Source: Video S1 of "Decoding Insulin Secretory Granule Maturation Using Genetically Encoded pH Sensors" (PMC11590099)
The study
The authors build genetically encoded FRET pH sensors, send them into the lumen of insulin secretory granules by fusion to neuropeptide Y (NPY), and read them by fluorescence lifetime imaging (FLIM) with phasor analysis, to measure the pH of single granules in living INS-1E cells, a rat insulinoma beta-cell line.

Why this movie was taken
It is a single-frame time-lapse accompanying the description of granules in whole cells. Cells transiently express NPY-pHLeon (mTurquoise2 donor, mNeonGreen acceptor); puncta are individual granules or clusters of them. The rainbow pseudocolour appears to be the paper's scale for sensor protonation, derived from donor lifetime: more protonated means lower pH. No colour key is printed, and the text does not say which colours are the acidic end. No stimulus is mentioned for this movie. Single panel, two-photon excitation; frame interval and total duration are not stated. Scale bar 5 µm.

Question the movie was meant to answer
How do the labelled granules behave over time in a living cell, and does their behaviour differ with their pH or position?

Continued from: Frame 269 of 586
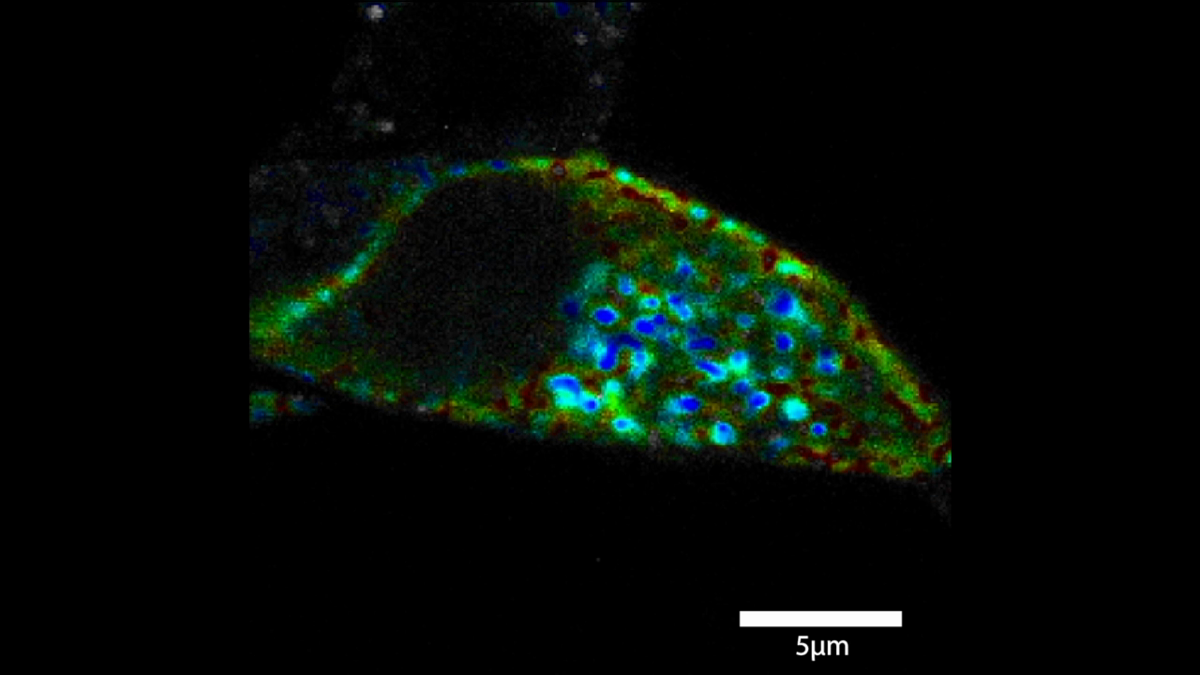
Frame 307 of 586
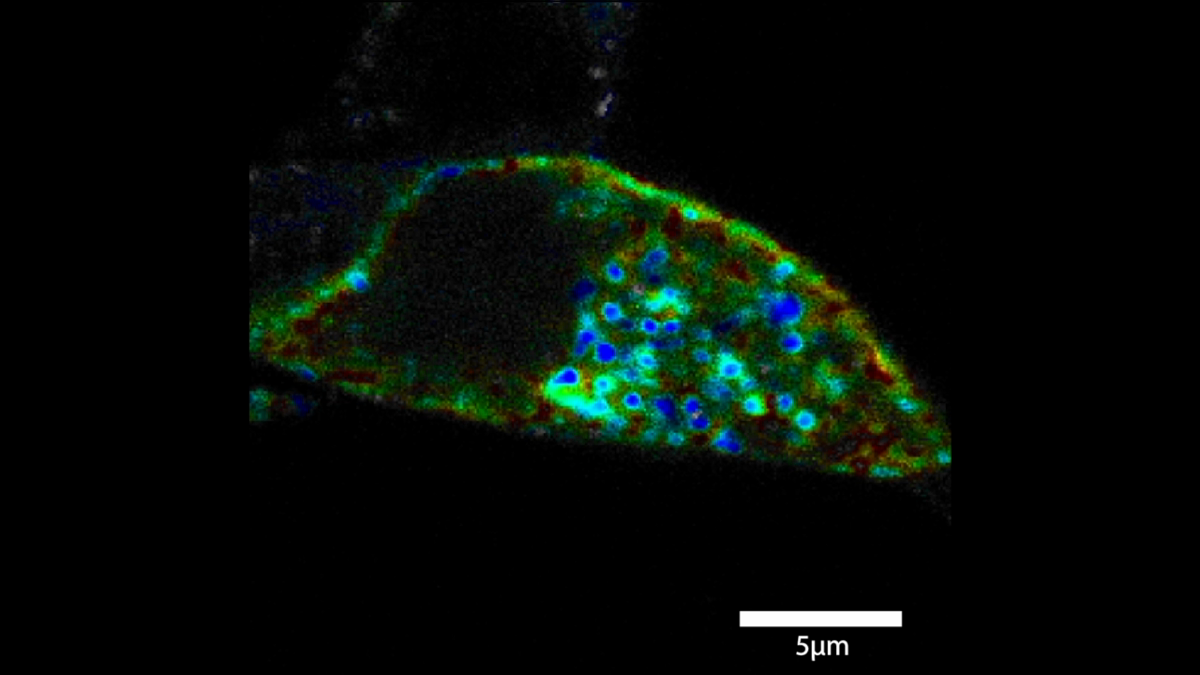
The cell's granule pool keeps mixing beside the nucleus, but a few acidic granules hold their places and help explain changes next to them. The large outer body dims, loses its core and stretches, then regains a compact, strongly protonated core. Just beneath it, an acidic granule stays within about a quarter of a micron and remains distinct throughout, so a focus shift of the whole plane is unlikely. The body itself probably tilts out of plane, or its clustered members separate and regroup; proton loss and recovery are not needed.

The patch at the lower nuclear edge first resolves into acidic-cored granules, then becomes more continuous and less protonated, while one acidic granule stays at its nuclear side. I leaned too far toward packed granules: Golgi or trans-Golgi membrane, with granules against it, fits again, though ER overlap remains possible. Confinement thus persists at both the pool's outer and nuclear sides, with no fusion evident.

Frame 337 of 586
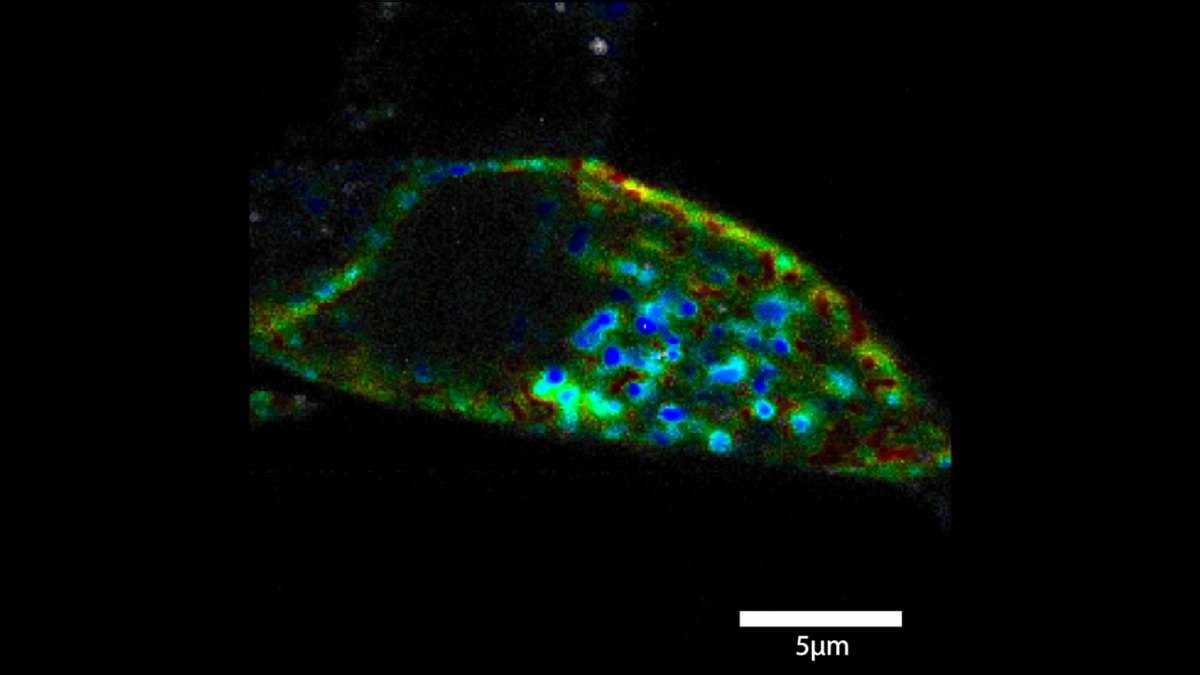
The granule pool keeps mixing, but a scattering of granules stays confined, and these span the lifetime scale. A punctum of intermediate lifetime just beneath the upper membrane, above the large outer body, holds within about 0.2 µm throughout. That is how a granule caught in cortical actin or tethered there would behave, although a persistent ER structure is not excluded and docking cannot be judged. At the nuclear border, two strongly protonated granules lie side by side for most of the interval, perhaps held by the same microtubule or simply crowded together.

The two slow bodies at the tipward border also barely move, yet both briefly show strongly protonated cores, then drift back toward intermediate lifetime. The reversible change, shared by both, weakens the lasting pH difference I had revived, and favours focus or overlap. The large outer body recovers its compact form once more, then fades. The patch at the lower nuclear edge alternates between acidic cores and a smoother form, so Golgi and packed granules both remain possible. No fusion is evident.

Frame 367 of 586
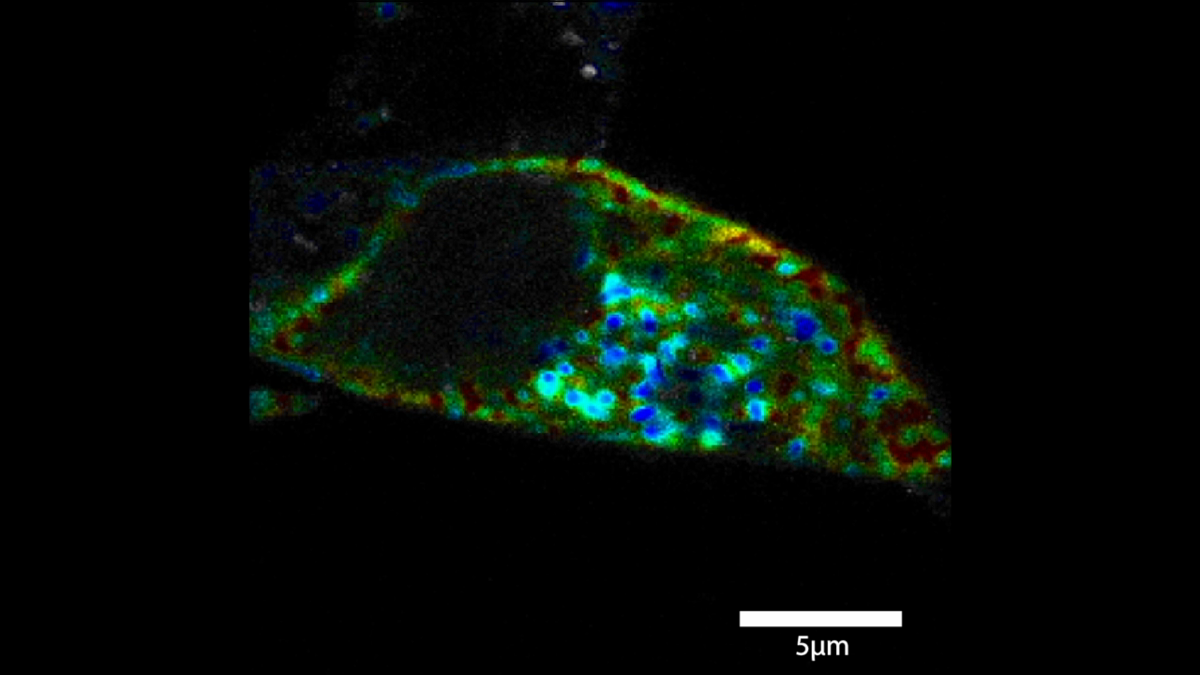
The pool's outer margin now moves: the acidic granule beneath the large outer body sets off tipward first, by roughly 0.8 µm, and the body follows, so that the two come nearly into contact by mid-interval. They end about 1.4 and 1 µm tipward of their starting places and then largely stop. The upper-membrane punctum and the slow body at the lower tipward border stay within about 0.3 µm meanwhile, so whole-cell drift is unlikely. Successive movement along one microtubule, a physical link between the two, or local cytoskeletal flow could explain it; a common cause is likelier than independent jiggling. The body regains a compact acidic core before and after moving. I treated these two acidic structures as firmly confined, but they were only temporarily held.

The patch at the lower nuclear edge resolves into several acidic-cored puncta, tilting again toward packed granules, although Golgi membrane may lie among them. A sensor-poor gap containing dim, long-lifetime bodies opens within the pool; granules leaving focus or an unlabelled organelle could explain it. No fusion is evident, and lifetime still does not predict who moves.

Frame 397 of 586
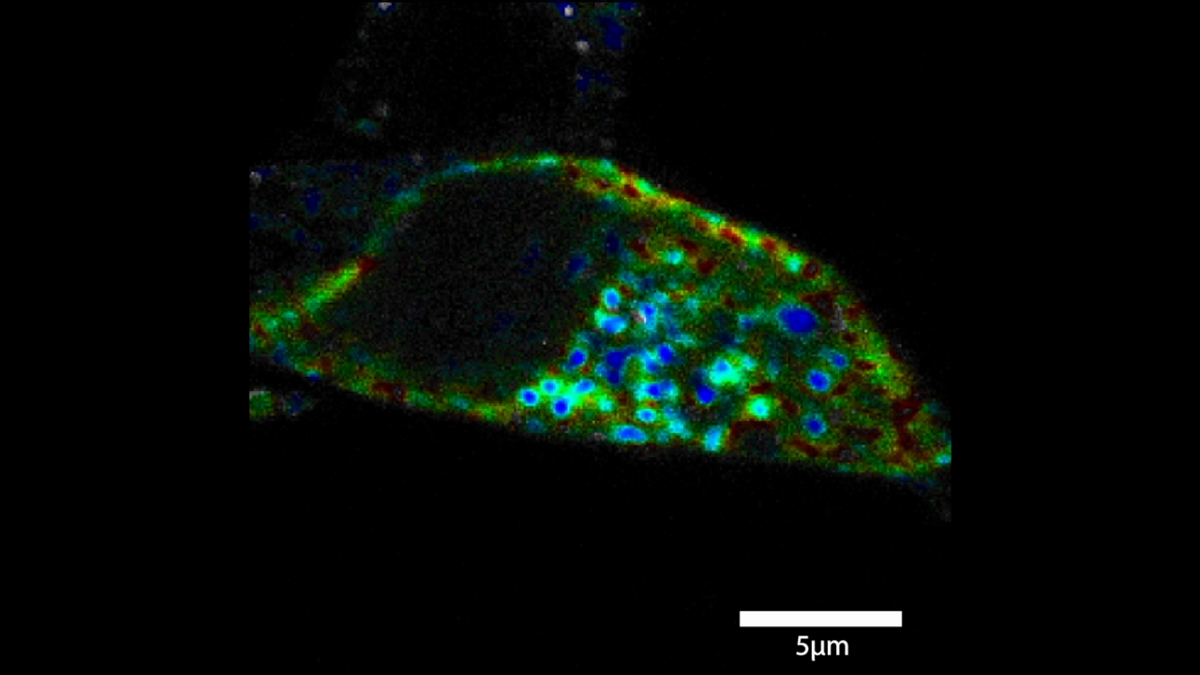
The cell's granule pool keeps mixing, but the large outer body briefly loosens and then regroups almost where it began. It becomes an irregular, spread group early on, compacts about midway, and stays a broad, strongly protonated oval to the end. Reversible packing of cluster members, or tilting through focus, explains this better than pH change; the earlier tipward shift did not start a sustained run.

The slow body at the lower tipward border moves less than about 0.2 µm, yet its acidic core fades, returns and fades again, showing that measured lifetime can waver without lateral movement. The upper-membrane punctum also holds within about 0.4 µm and briefly shows an acidic core, favouring a confined granule over plain ER, though docking remains unproven.

The patch at the lower nuclear edge merges into a smoother, less protonated band, then resolves into several acidic-cored puncta, so it certainly includes packed granules. Granules refill the central sensor-poor gap, which was therefore temporary. No fusion is evident.

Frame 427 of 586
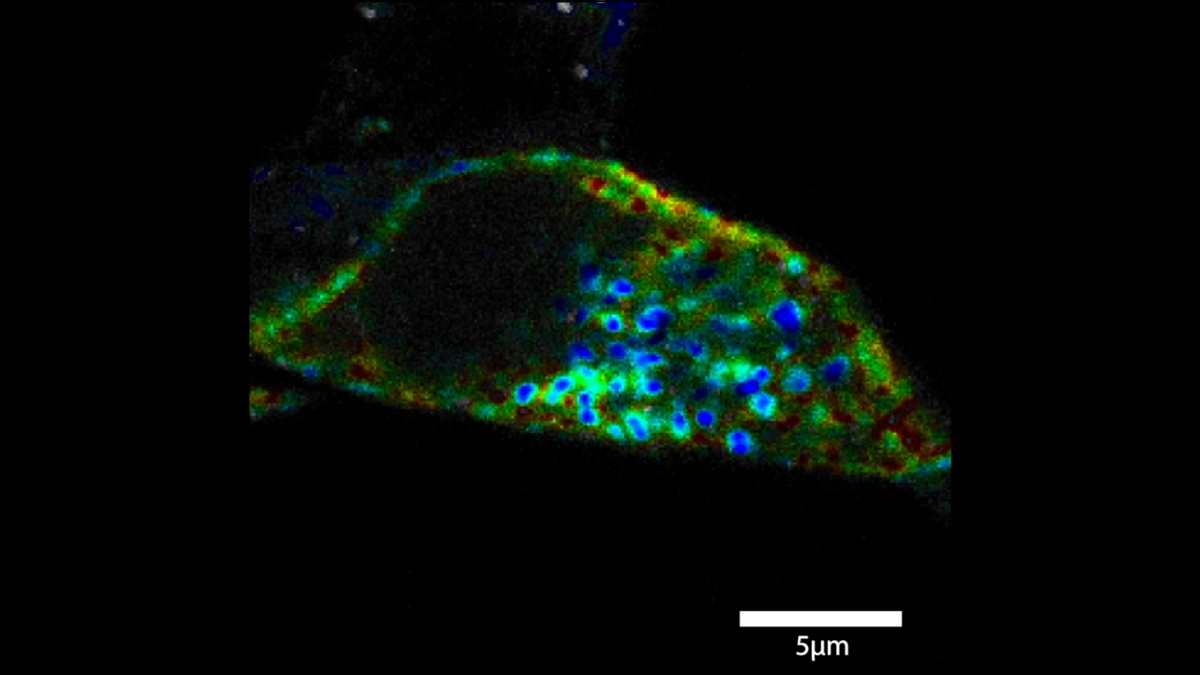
The granule pool keeps mixing beside the nucleus, while a punctum along its lower membrane makes a small tipward shift. It holds its place at first, mostly at intermediate lifetime, then moves about 0.9 µm in the second half and ends with a strongly protonated core. It advances in small steps that join up, so it is probably one granule released from local confinement or pulled along a microtubule. Its core comes and goes on the way, so focus or overlap explains the lifetime change better than acidification.

Two acidic granules at the nuclear border stay paired, with their spacing opening only slightly at the end, suggesting shared confinement. The acidic granule at the nuclear end of the lower patch stays within about half a micron while the patch beside it smooths and then resolves into cores again. The upper-membrane punctum stays within about 0.2 µm. The large outer body twice loses and regains strong protonation almost in place, too reversibly to show maturation. No fusion is evident.

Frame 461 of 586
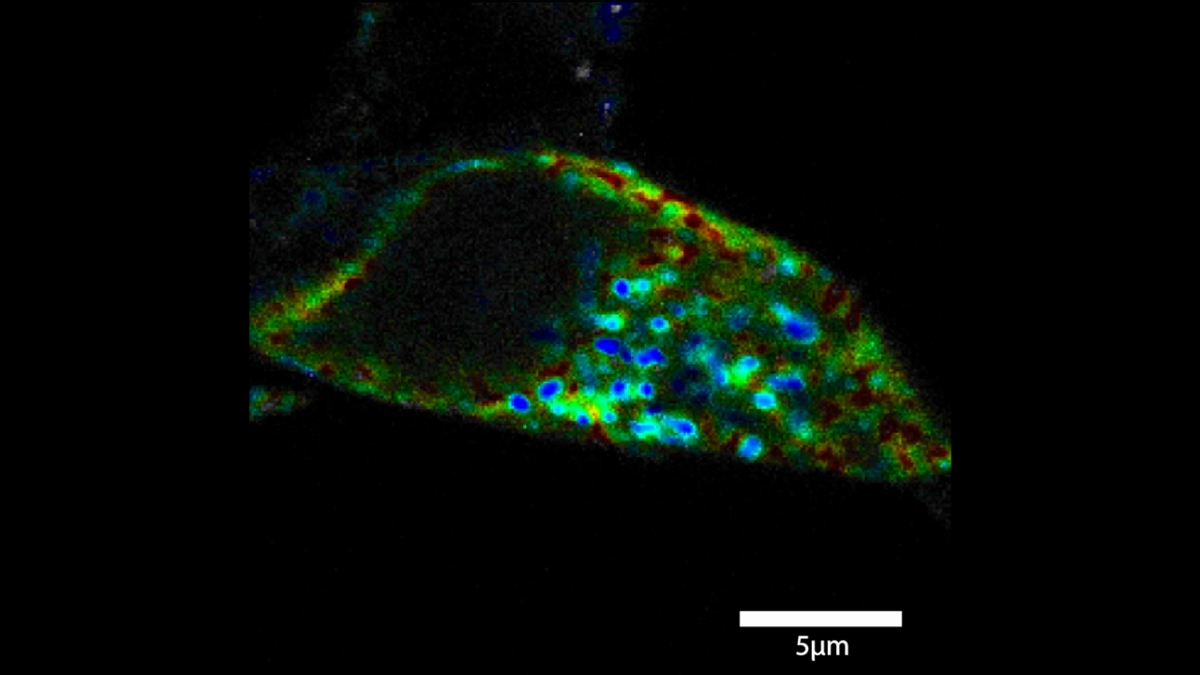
The granule along the lower membrane has stopped travelling and is held again: after its roughly 1 µm tipward shift, it now stays within about 0.4 µm. Brief transport followed by renewed capture, perhaps in cortical actin, would fit. Its acidic core disappears, returns, then shrinks by the end, further evidence that its earlier core did not mark lasting acidification.

In the upper perinuclear strip, an acidic granule also stays within about 0.4 µm, losing and regaining its core, while the dim, long-lifetime body beside it stretches along the nucleus and fades. Their separate behaviour argues against uniform focus drift.

The large outer body stays compact at first, then loosens to a diffuse patch without a clear core, and ends elongated with the core restored, as expected of a rearranging or tilting cluster. The central sensor-poor gap reopens, showing that it recurs as granules remix. The acidic granule at the nuclear end of the lower patch remains confined. No fusion is evident.

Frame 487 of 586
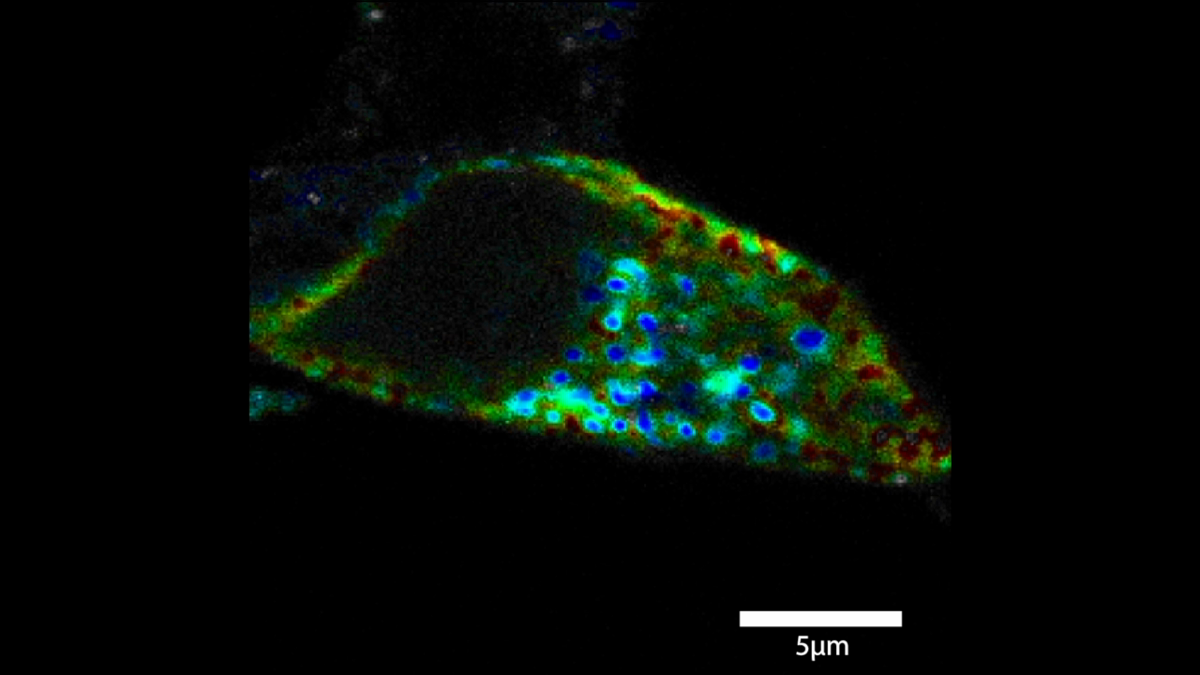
The cell spreads a packed group of granules into a loose file along the lower membrane. At first they overlap as one elongated, intermediate-lifetime mass with few distinct cores. They then separate, and by the end four or five acidic-cored puncta lie about 1 µm apart. Declustering along the cortex, perhaps on a shared microtubule or in cortical actin, would fit, but granules entering focus could add members. The cores probably emerge because overlap falls, not because the granules acidify, and a file is not evidence of docking.

The granule tipward of this file is released again: it moves nearly 1 µm farther tipward by two-thirds of the interval, and ends about halfway back, wavering in lifetime and dim, probably partly out of focus. The slow body at the lower tipward border stays within about half a micron, but keeps an acidic core through the second half, so it is probably an acidic granule whose signal was earlier mixed with its surroundings. The large outer body elongates, fades and regains its compact core again. No fusion is evident.

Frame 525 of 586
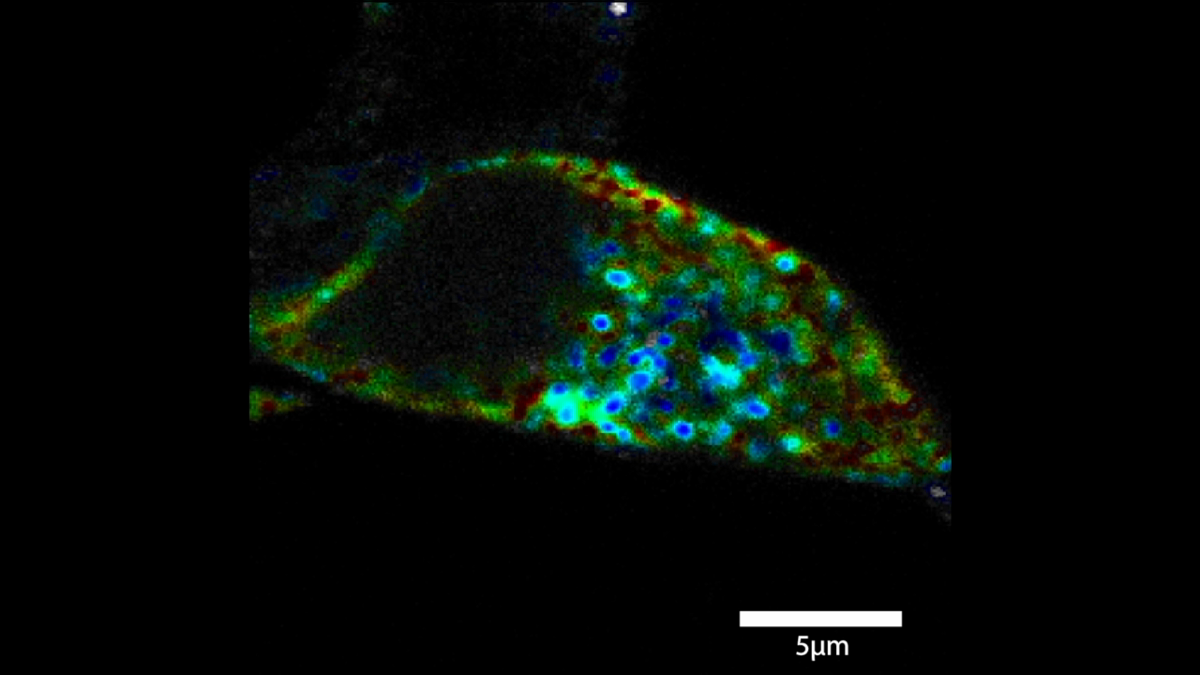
The large outer body loses its compact form and then travels back toward the pool. Through the first third it stays strongly protonated and creeps about half a micron tipward. It becomes a diffuse, less protonated patch, and that patch shifts poolward in successive steps until a dim, long-lifetime body lies roughly 1.3 µm nearer the pool. The steps join up, so this is probably the same body moving while partly out of focus, perhaps drawn back along microtubules; replacement by another structure is not excluded. Proton loss followed by reacidification is not needed.

Near the lower membrane, two neighbours stay within about half a micron. One is dim, with an acidic core that weakens; the other stays mostly intermediate in lifetime from early in the interval. Similar confinement at different apparent pH again fits local actin or crowding, though focus blurs the pH comparison. The upper-membrane punctum also holds, showing an acidic core only briefly.

The patch beneath the nucleus draws back toward the pool by roughly 1 µm, mostly late, and the acidic granule at its nuclear end leaves that site, so its long confinement was temporary. No fusion is evident.

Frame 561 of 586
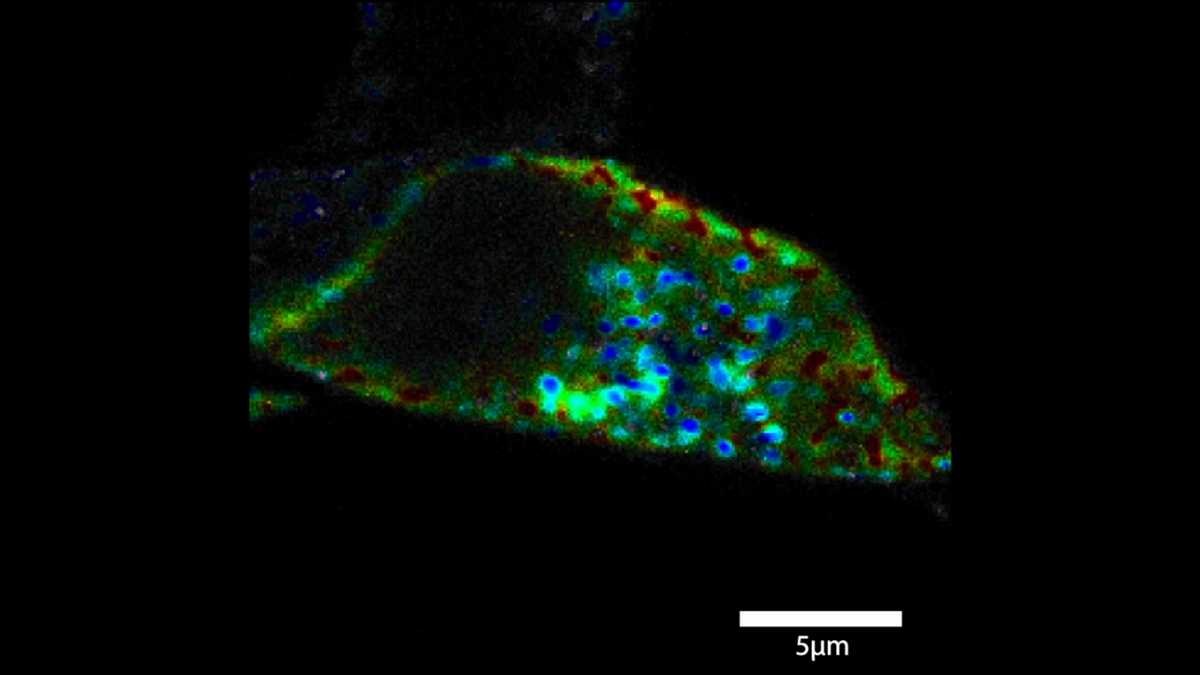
The large outer body re-forms nearer the pool while a few acidic granules appear on the pool's upper side. The dim body at its new place becomes compact, strongly protonated and brighter by mid-interval, holding within about 0.8 µm, then resolves into two puncta and dims. Recovery and splitting favour the same granule cluster coming back into focus, although a degradative compartment is not excluded.

Beside the nucleus, a bright, mostly intermediate-lifetime punctum enlarges, wavers in lifetime and fades. A dim, long-lifetime body then occupies its site and gives way to a diffuse patch, while several acidic-cored granules appear tipward of it. Exchange or focus explains this better than one granule acidifying. These newcomers are few and intermittent, no more than this strip held at earlier times, so they show passing granules rather than a lasting shift of the pool.

The upper-membrane punctum stays within about 0.3 µm, though it ends indistinct as an acidic granule appears roughly 1.5 µm nuclearward. An intermediate-lifetime cluster in the tipward half of the pool also holds its place while changing shape. An acidic granule again occupies the nuclear end of the lower patch, its identity uncertain. No fusion is evident.

